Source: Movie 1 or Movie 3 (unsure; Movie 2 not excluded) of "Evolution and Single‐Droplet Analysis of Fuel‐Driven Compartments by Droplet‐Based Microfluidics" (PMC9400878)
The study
The authors enclose a cell-free chemical reaction in water-in-oil droplets of about 33 pl. The fuel EDC converts the peptide Ac-F(RG)3D-OH to a more positively charged anhydride, which hydrolyses back. The anhydride can phase-separate with a polyanion into coacervate-based droplets. There are no cells.

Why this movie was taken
To follow the contents of one trapped microfluidic droplet after peptide and fuel are mixed. The large oval is presumably that droplet. Intensity appears pseudocoloured (dark blue low), so blue is probably not a separate marker. The dye is Cy3-A15, bound to the polyanion pU, if this is Movie 1, or sulforhodamine B, with the polyanion pSS, if Movie 2 or 3. Images are probably maximum z-projections of confocal stacks. Single panel, 49 frames, no clock; stacks were 17.4 s apart in the pU experiment, but the interval here is unsure. Scale bar 10 µm.

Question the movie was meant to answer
How do the number, size, position and brightness of any coacervate-based droplets change over time?

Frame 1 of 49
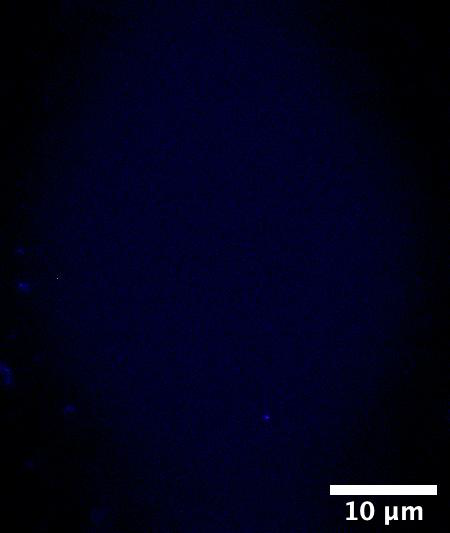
The water-in-oil droplet is a closed reaction vessel holding peptide, polyanion, dye and a finite dose of the fuel EDC. EDC activates the peptide's C-terminal aspartate into a cyclic anhydride. This removes the negative charges that weaken the arginines' attraction to the polyanion, so enough anhydride lets the two condense into a dense, liquid coacervate. Water hydrolyses the anhydride back all the while, so the coacervate should last only while activation keeps pace; as EDC runs out, it should dissolve. The movie probes how nucleation, growth, fusion, settling and decay play out when all the material is confined in one small volume.

At this point the polyanion appears to be still almost entirely dissolved. The dye, which reports the polyanion directly if it is Cy3-A15, spreads weakly and evenly through a vessel about 37 µm across at its widest, near the 40 µm expected for a 33 pl sphere. Its outline runs out of view at both ends, so the vessel is elongated or perhaps still moving into its trap. Either little anhydride has built up yet, or any coacervates are too small to resolve. One compact submicron spot lies within the outline; it could be a first coacervate or a pre-existing aggregate, and only growth or loss will tell. The few spots beyond the edge probably are not part of this reaction, perhaps residue on the trap or in the oil.

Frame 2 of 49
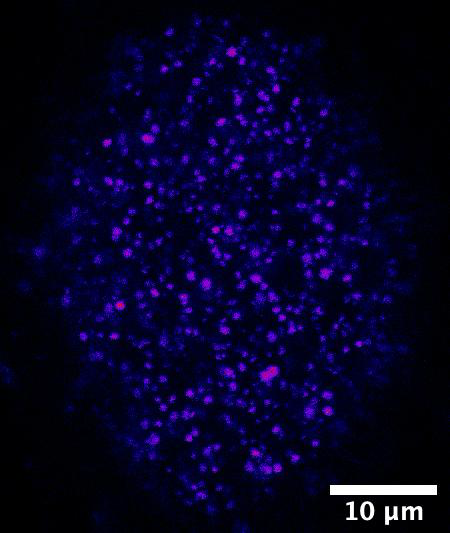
Enough peptide has now been activated to push the mixture past its phase-separation threshold, and coacervates have condensed throughout the reaction vessel within one frame interval (about 17 s if this is the pU experiment). Hundreds of spots, mostly 1 µm or less across, fill the vessel that was nearly uniform before. Because EDC was mixed through the whole volume, the anhydride probably crossed the threshold everywhere at about the same time, so many nuclei formed before any could deplete their surroundings. The clearest gaps between spots are only about 10-25% dimmer than the solution was, so the dye, and the polyanion with it if it is Cy3-A15, has only begun to leave the solution. Haze from spots out of focus may hide some of the loss.

A few coacervates are already larger and brighter, including an elongated pair about 1.5 µm long. These two may be fusing, though in a projection they could simply lie at different depths. The vessel's upper end now closes within view while the marks outside it have not moved, so the vessel has probably come to rest in its trap. Settling cannot be judged from this view. The lone early spot can no longer be identified in the crowd, so its nature stays open.

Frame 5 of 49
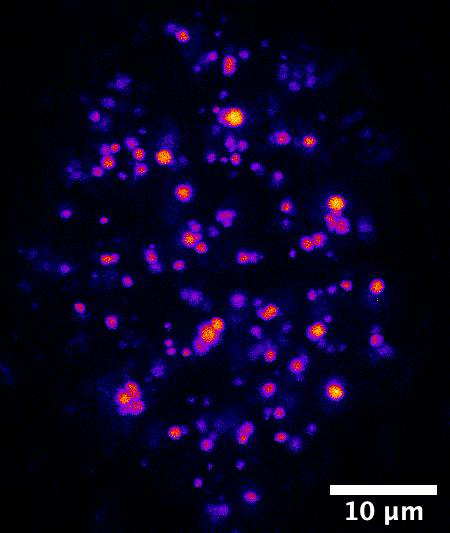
The coacervates are coarsening and still collecting material: over three frame intervals, the hundreds of fine spots have given way to roughly a hundred, many now 1-2 µm wide and much brighter. The solution between them has dimmed to about half its level at first appearance, most of the drop coming in the first interval, so the dense phase is still drawing dye out of solution. Continuing EDC activation would do this by making more anhydride.

Fusion is probably the main route to fewer bodies, because liquid coacervates merge on contact and these shift position enough between frames to meet often. Several now sit in lobed groups 3-4 µm long, as expected for coacervates touching or partly merged, although overlap in depth or movement during a stack could give the same shapes. I cannot follow any single pair through to a rounded product. Ostwald ripening may contribute, but fewer, larger bodies are not a sign of fuel running out. The brightening of each coacervate need not mean a higher concentration, since larger bodies fill more of the optical section. Coacervates still occupy most of the oval, so there is no clear gathering at one place yet.

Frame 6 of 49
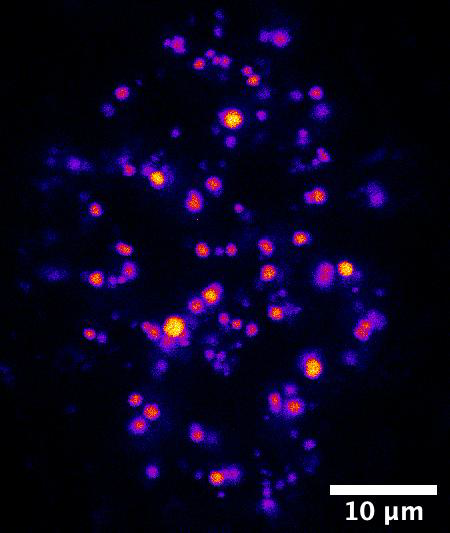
The coacervates keep coarsening, more slowly than in the first burst: somewhat fewer remain, and the largest are now compact bodies about 2 µm or more across. The best fusion candidate is a bright coacervate in the upper part of the vessel, which stayed almost in place while its elongated, shouldered outline became nearly round. Surface tension would do this to a liquid after a merger, although a neighbour moving out of overlap could look similar.

Not every lobed group was merging. Where a four-lobed cluster sat near the lower left edge, three separate round coacervates now lie, so if these are the same ones, some lobes were only touching or overlapping in depth. Most others cannot be matched between frames. If the interval is about 17 s, Brownian motion alone could carry a 1 µm body several micrometres in water, enough to supply frequent encounters. The coacervates remain spread across the oval, with no sign yet of net dissolution.

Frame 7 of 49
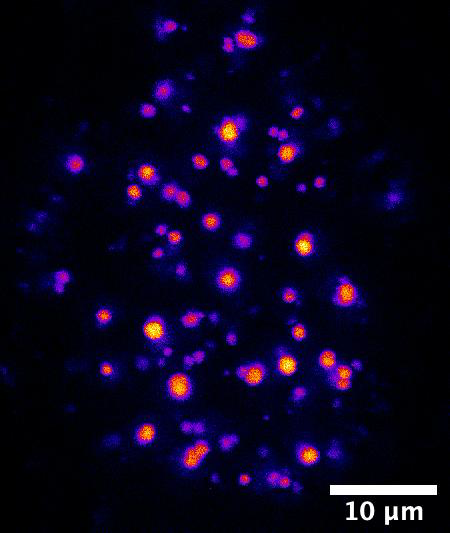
The coacervate population keeps coarsening: the dense phase is being gathered into fewer, larger bodies. Many of the fine spots around the larger coacervates are gone, and several compact bodies of roughly 2-2.5 µm now stand well apart. Loss of small ones alongside more large ones fits fusion better than dissolution, since the coacervates remain as bright as before. Ripening could still remove some of the smallest.

Encounters continue. A body about 3 µm long with two bright lobes near the bottom may be two coacervates merging, and three others touch or overlap at lower right. The upper coacervate that had rounded up, if it is the same one, has a dim shoulder again, probably a neighbour in contact or at another depth. Most bodies have moved too far to match, so no merger can be followed. As numbers fall, collisions should become rarer and coarsening slower. Gathering at one place is still not evident.

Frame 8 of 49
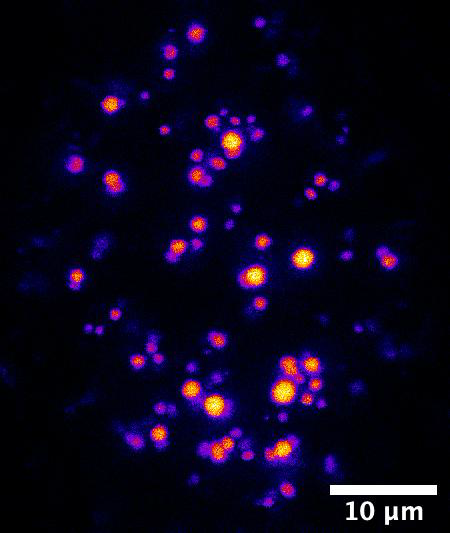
The coacervates are still coarsening, and they are now less evenly spread: several stand in loose groups with clearer solution between them. Near the lower right, about six smaller bodies lie within a few micrometres of one roughly 2.5 µm across, where a trio and two larger coacervates were close together before. A second group surrounds the bright coacervate in the upper part. The largest bodies are brighter, as expected if fusion and continuing anhydride production are enlarging them, so the dense phase is not yet dissolving.

Grouping could be chance overlap in depth, but sinking may contribute. Settling speed rises with the square of radius, so if the dense phase is 5-10% heavier than the solution, a 2.5 µm coacervate could sink several micrometres in 17 s and sweep up slower, smaller ones. Sinking along the viewing axis would be hidden in a projection, and the groups are not converging on one place. Most neighbours keep separate outlines, so proximity has not yet meant merger.

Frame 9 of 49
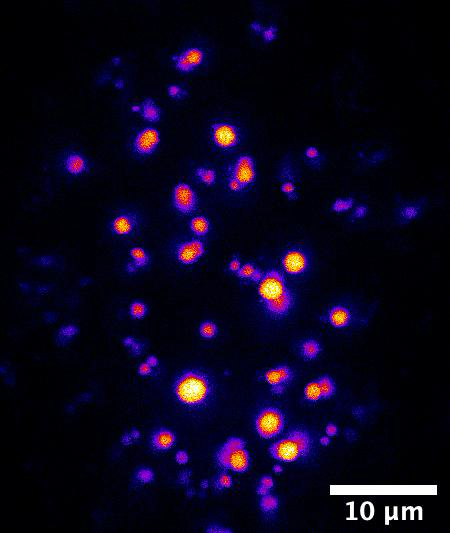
Fusion still appears to be the main route of coarsening, and it has probably just produced the largest coacervate so far. In the lower middle of the vessel, two bright neighbours have given way to one round, very bright body about 2.5-3 µm across. Its size is roughly what pooling their volumes would give, perhaps with some smaller coacervates added. The merger itself fell between frames, so this is inferred. If correct, the dense phase is fluid enough to become round within one interval.

The cluster at lower right has loosened: a large coacervate, possibly the same one, lies a little lower without its ring of small companions. Some may have fused with it and others drifted away, so the grouping was at least partly transient, which weakens the case for sinking. Several bright bodies have dimmer partners that keep separate outlines, perhaps at another depth. Coacervates are fewer overall, but the large ones remain bright, so net dissolution is not evident.

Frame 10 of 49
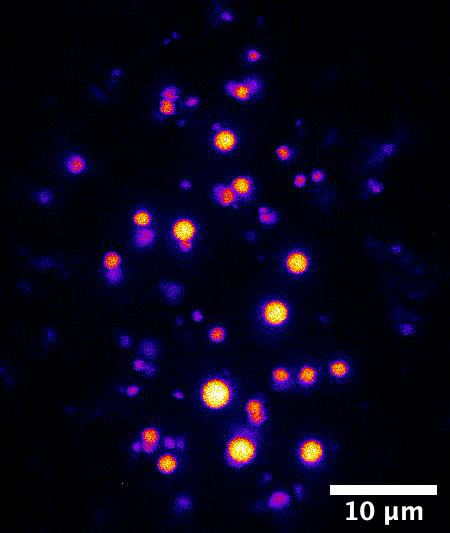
The coacervates are still merging, and the dense phase is moving into a small set of large, round bodies. The best case is in the middle of the vessel, where a bright coacervate and its dimmer partner have given way to one round body about 2.5 µm across. To the left, three neighbours seem to be replaced by one brighter body with a small companion. Each merger fell between frames, and separation or drift could explain either case. To the lower right, two touching pairs have probably resolved into separate round coacervates, another warning that contact or overlap need not end in fusion.

The largest coacervate, about 3 µm wide, appears to have shifted about 2 µm without visibly growing. In contrast, a smaller one near the left side has not moved, so it may be held at the water-oil interface. Large bodies remain bright and spread out, so neither net dissolution nor gathering at one site is evident.

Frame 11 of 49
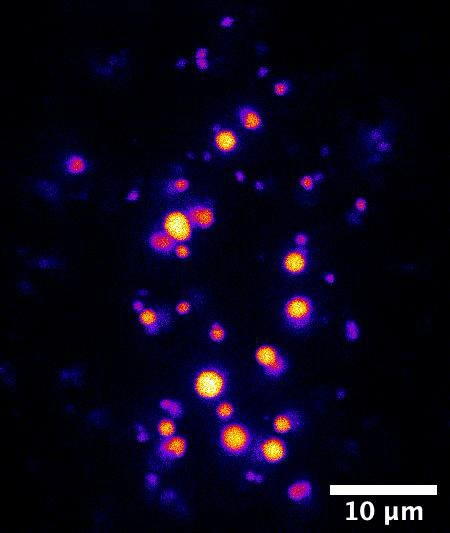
Coarsening continues through encounters among already large coacervates, and one merger may have been caught before it finished. Left of centre, a round coacervate about 2.2 µm wide is now a slightly oval one of about 2.7 by 3 µm. That is roughly twice the volume, as expected if it absorbed a similar-sized neighbour, perhaps one of the pair previously to its upper right. An oval outline fits incomplete relaxation by surface tension, but overlap or movement during the stack could also produce it. Three other coacervates now touch or overlap it.

Mobility differs within the vessel. One coacervate near the left side and another in the upper middle have barely moved, while others shifted 1-2 µm. Interface pinning could explain this, or simply less drift there. The upper one also keeps its tiny companion, so proximity still does not ensure fusion.

The largest coacervate is not visibly bigger. One large neighbour below it is dimmer at similar size, probably from a change in depth rather than dissolution, since others remain bright.

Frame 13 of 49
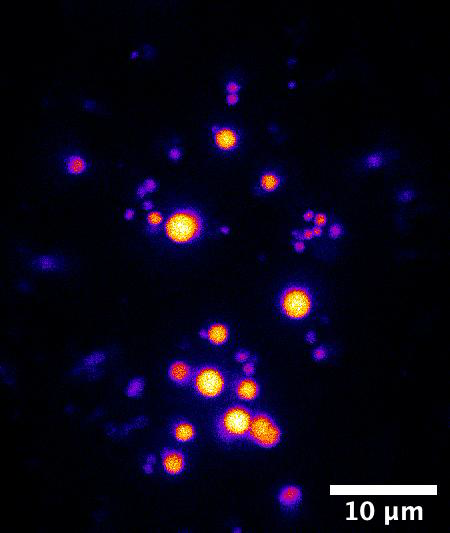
Fusion is now supported by a pair that can be followed. On the right of the vessel, two coacervates about 2.2 and 2.5 µm wide approached, touched end to end, and were then replaced by one round body about 3 µm across, close to the size their pooled volumes predict. Contact to rounding took no more than about one interval, so the dense phase is fluid, with surface tension outpacing viscous resistance.

The oval coacervate left of centre became round and grew to about 3.3 µm as its larger neighbours disappeared. It probably absorbed some of them, which supports the earlier reading of a half-relaxed merger, and it is now the largest body.

Contact does not always lead to quick fusion. An elongated body at lower right stayed two-lobed, perhaps two coacervates at different depths, and about seven small ones now cluster at right with separate outlines. Several large bodies have barely moved, as slow diffusion or resting on an interface would allow. The large bodies remain bright, with no net dissolution evident.

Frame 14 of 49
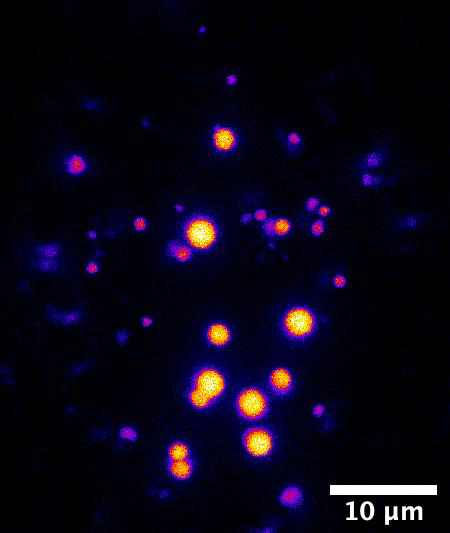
The dense phase is still passing into fewer large bodies, and fusion remains the best explanation. At the lower right, the two-lobed coacervate and its bright neighbour have given way to two separate round bodies, each about 3 µm across. One is about the size expected from pooling the two lobes, so that pair was probably merging after all. This makes my suggestion of two depths less likely, although the two bodies have moved too far to match for certain.

In the lower middle, a roughly 2 µm coacervate has moved against its larger, nearly stationary neighbour, and the two now share a broad waist. This could be a merger caught before rounding, or overlap in depth. At the lower left, two similar coacervates have come together but keep a clear notch.

The cluster of small coacervates at the right has dispersed, leaving a few separate bodies, so it was at least partly transient. The large bodies remain bright, with no net dissolution evident.

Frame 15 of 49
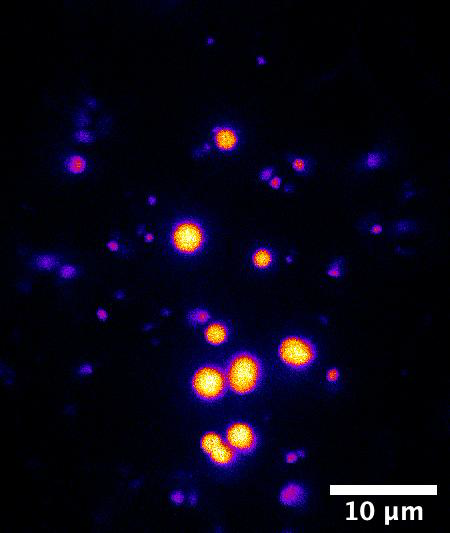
Surface tension has now finished the merger suspected in the lower middle: the waisted pair has become one round coacervate about 3.2 µm across, in almost the same place and close to the pooled volume of the two lobes. That makes overlap in depth unlikely. Next to it, the roughly 3 µm and 2.2 µm coacervates have probably fused too, leaving an oval body of about 3.1 by 3.9 µm whose volume matches their sum and which has yet to round up. A second oval lies to its right, so which body took up the smaller one is uncertain.

At the lower left, the notched pair seems to have travelled about 3.5 µm together and now has a broader waist, suggesting attachment and slow merging. A third coacervate beside it keeps its outline.

The largest coacervates now lie mostly in the lower half, perhaps drawn by drift or settling along the curved interface, while several others remain nearly stationary. Net dissolution is still not evident.

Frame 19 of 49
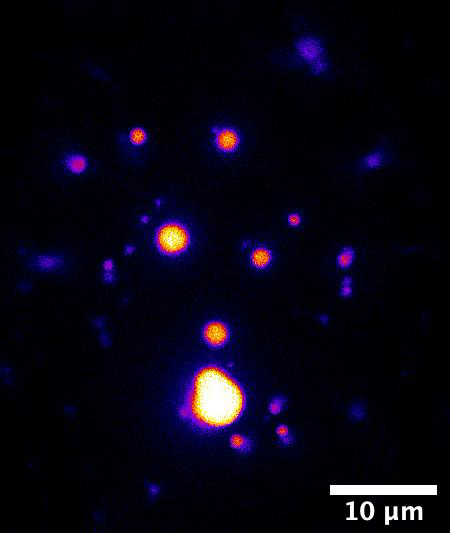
Coalescence is now gathering the large coacervates into one dominant body in the lower middle of the vessel. In frame 16, five large coacervates lay in this region. By frame 17, two pairs had fused, leaving three round bodies of about 3, 3 and 3.7 µm. Two of these joined at a broad neck in frame 18, and all three are now one pear-shaped body of about 4.7 by 5.4 µm, close to their pooled volume. Its narrow end lies where the stationary third coacervate sat, so that one probably joined last and surface tension has not finished rounding the body. Fusing required the water film between them to drain, yet rounding remains fast.

This is the first clear gathering at one place, which strengthens the case for drift or settling along the curved interface. A 2.4 µm neighbour stays apart, as do several stationary coacervates. These look slightly dimmer but have not shrunk, so bleaching or early loss of dye is possible; net dissolution is not established.

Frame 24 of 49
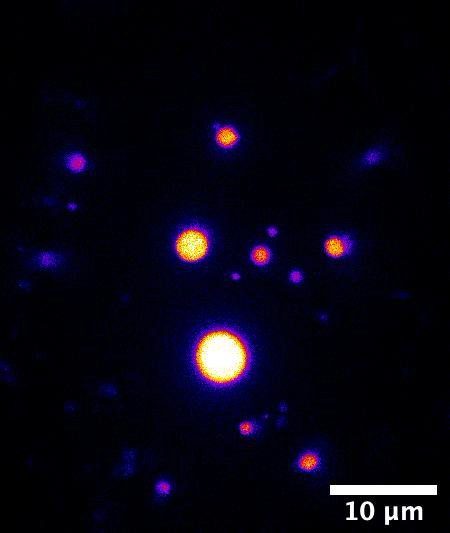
The dominant coacervate has finished rounding and has probably swallowed its 2.4 µm neighbour. Surface tension turned the pear into a near-sphere by frame 20. The large body then crept up to the stationary neighbour and seemed to touch it in frames 22-23; by frame 24 one round body of about 4.9 µm remains. Pooled volumes predict only about 0.2 µm of growth, so diameter alone cannot prove this merger. The apparent delay at contact suggests that draining the water film, not rounding, limits fusion.

The second-largest coacervate probably fused too. A small one, roughly 1.5 µm wide, came in from the upper left, lay against it in frames 20-21 and was gone by frame 22, while the larger body widened from about 2.7 to 3.0 µm and gained about a quarter in total dye signal by frame 23. The two largest bodies also moved toward the middle of the vessel, closing from about 15 to 11 µm apart. This fits heavy coacervates sliding down a curved floor seen from above. However, a coacervate about 2 µm wide swept steadily in from the upper edge, so internal flow probably contributes. Several others remain fixed, probably pinned at the interface.

Fine coacervates are fewer, but most large ones keep their size, so fusion still explains the decline better than net dissolution.

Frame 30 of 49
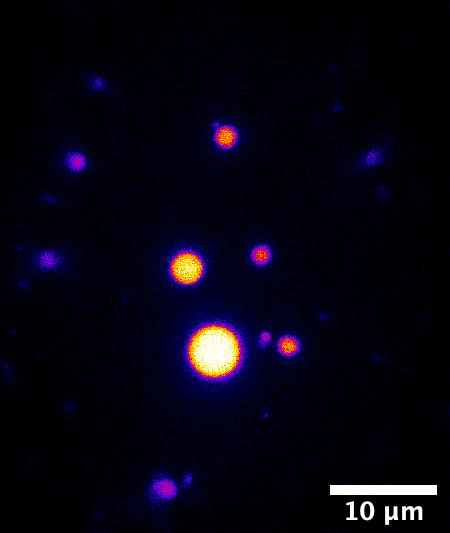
Coarsening has slowed because so few large coacervates remain to meet. The dominant body stays about 5 µm wide, with no merger evident, although the second-largest has crept toward it, narrowing their separation from about 11 to 8 µm.

Smaller coacervates are still carried toward or around this pair. The one that swept in from the upper edge travelled another 10 µm by frame 26, then stopped beside the dominant body without touching it. Its two-lobed shape on the way may be a merger, but could also be one body recorded twice as it moved during the stack, since it ended no larger. Another slid about 13 µm leftward through the lower part. A small one beside the pair, still until frame 28, then moved about 6-7 µm, so any pinning there was reversible. Such varied paths fit internal flow along with settling.

The dense phase has begun to give dye back. The two largest coacervates have dimmed slightly at nearly constant width, while the solution, at its faintest over the preceding intervals, has brightened from about a third to about two fifths of its starting level. Bleaching would not brighten the solution, so hydrolysis is probably starting to outpace activation, although the large bodies do not yet shrink.

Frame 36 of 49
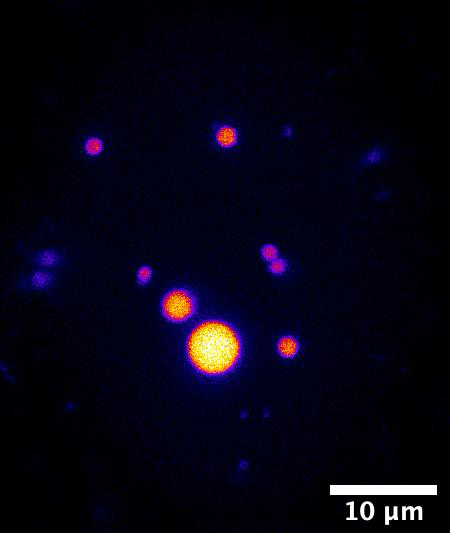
The dense phase is losing dye to the solution, while the two largest coacervates approach another merger. Both have dimmed further at nearly constant width, about 5 and 3.1 µm, and the solution around them has brightened steadily to more than half its starting level. Bleaching cannot do that, so hydrolysis is probably outpacing activation, loosening the coacervates and releasing dye. Clear shrinkage is still lacking.

The second-largest body stayed nearly still until frame 33, then moved 1 µm or more per frame, about 2 µm in the last. Only about 1 µm now separates the two edges in projection. Such a late, quickening approach fits release from the interface or a push from flow better than steady sliding. The small coacervate seen moving in frames 28-30 formed a shoulder on the 2 µm body beside the dominant one in frame 31 and was gone by frame 32, so it probably fused there, though the larger body did not gain measurably.

A small coacervate from the upper left swept inward past a stationary one without fusing, while the one that had slid through the lower part travelled up the left edge, suggesting recirculating flow. Two long-fixed coacervates have come loose in the last interval: the one at upper left has shifted about 2 µm, and the one right of the second-largest body now appears as a touching pair, probably one body recorded twice as it moved. Pinning is again reversible.

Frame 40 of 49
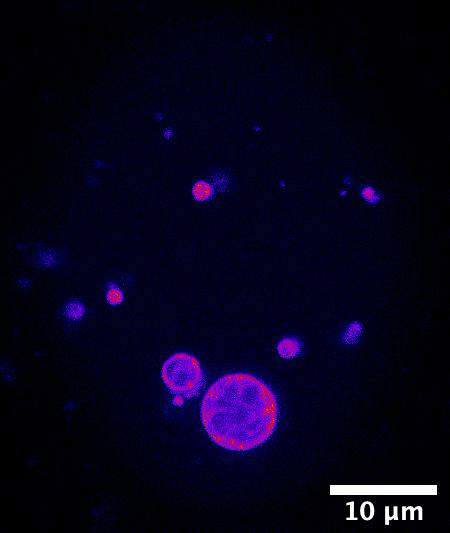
The two largest coacervates are swelling and separating internally, the first clear sign that the dense phase is breaking down. The dominant body became mottled by frame 38, held several rounded dye-poor compartments by frame 39, and is now a foamy sphere with a bright rim. It has widened from about 5.1 to 7.1 µm, nearly tripling in volume without absorbing its neighbour. The neighbour swelled to about 3.8 µm around one central compartment.

Hydrolysis probably now outpaces EDC activation, weakening peptide-polyanion attraction so that water enters. In large bodies, released molecules cannot escape quickly enough, so dilute phase probably nucleates inside as vacuoles. Coacervates of about 2 µm or less dim without visible vacuoles, consistent with shorter escape distances. Bleaching cannot explain the swelling, so the earlier dimming was probably at least partly early loosening.

The expected merger did not happen: the pair seemed to touch in frames 37-38, then separated as both moved about 6 µm downward, probably carried by flow.

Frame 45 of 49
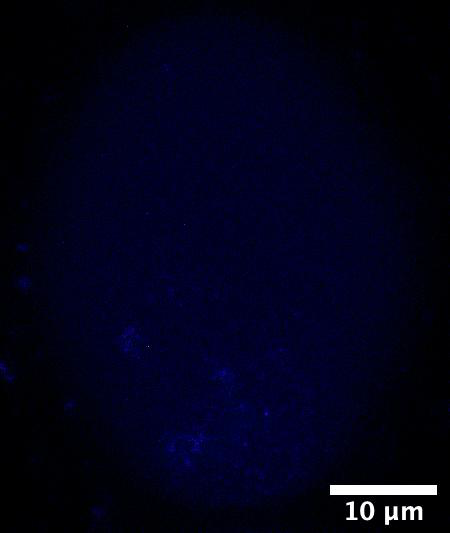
The whole coacervate population has dissolved, returning the vessel nearly to its starting state. EDC is probably almost spent, so hydrolysis has taken the anhydride below the level that holds peptide and polyanion together. The oval is now faintly and more evenly bright, which fits dye released into solution and not just bleached.

The dominant body did not keep swelling: it shrank from about 7 to 5.5 µm by frame 43 while its foamy interior cleared into a dim core within a thinning shell. Its vacuoles probably merged or emptied outward as the shell dissolved. By frame 44 its outline was ragged, as expected if surface tension was vanishing; one interval later only faint wisps remain. Large and small bodies disappeared almost together, probably because they share one solution and cross the threshold together.

Several coacervates of about 2 µm also became ring-shaped in frames 41-42, so I was wrong to suggest they escape vacuolation; they hollow later. Spots outside the oval persist, confirming they are not part of this reaction.

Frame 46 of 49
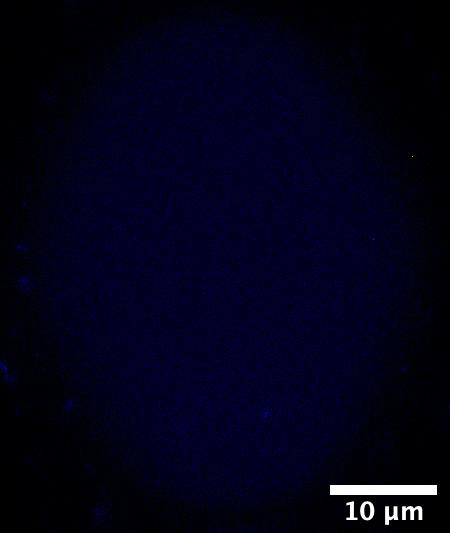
The last of the dense phase has dispersed, so peptide and polyanion now share a single, well-mixed solution across the vessel. The wisps left where the larger coacervates broke up are gone, and the dye is nearly even out to the interface, at about 97% of its level before the coacervates formed. Once nothing binds them together, small molecules or short polymers should spread across a few micrometres within seconds, so diffusion, perhaps helped by residual flow, could erase these remnants in one interval of about 17 s. Their rapid loss suggests the wisps were the tail of dissolution and not lasting aggregates. It fits anhydride falling below the phase-separation threshold, although neither anhydride nor EDC is measured here.

One compact spot in the lower part of the vessel outlasts the wisps, though it has dimmed since the previous frame. It is almost certainly the lone spot from the first frame: it occupies the same place, has shown there again whenever no coacervate covered it, and shifts only with the slow drift of the marks outside the vessel. It never grew while the coacervates around it did, so it is probably residue fixed to the trap or chip, not a surviving coacervate.

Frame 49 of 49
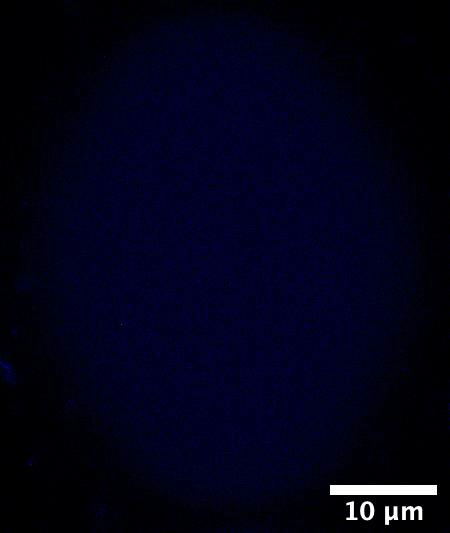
The vessel has settled as a single mixed solution: over three more intervals no new coacervate forms and the dye stays evenly spread at nearly constant brightness. This is expected if the fuel is nearly spent and most peptide is back in its hydrolysed, less positively charged form. A trace of anhydride could remain below the phase-separation threshold. The dye level is within about 3% of where it began, so bleaching was slight over the whole cycle and the earlier dimming of the coacervates was mainly release.

The last compact spot had faded almost to background by frame 47. Several marks outside the vessel dimmed over the same frames, so a small focus change or bleaching explains the loss better than dissolution, and the spot remains most likely a fixed residue.

Overall, the coacervates went from hundreds to a few large ones mainly by fusion, then vacuolated and dissolved almost together. If frames are 17 s apart, that lifetime was about 12-13 minutes. Whether fresh EDC would restart the cycle is not tested here.

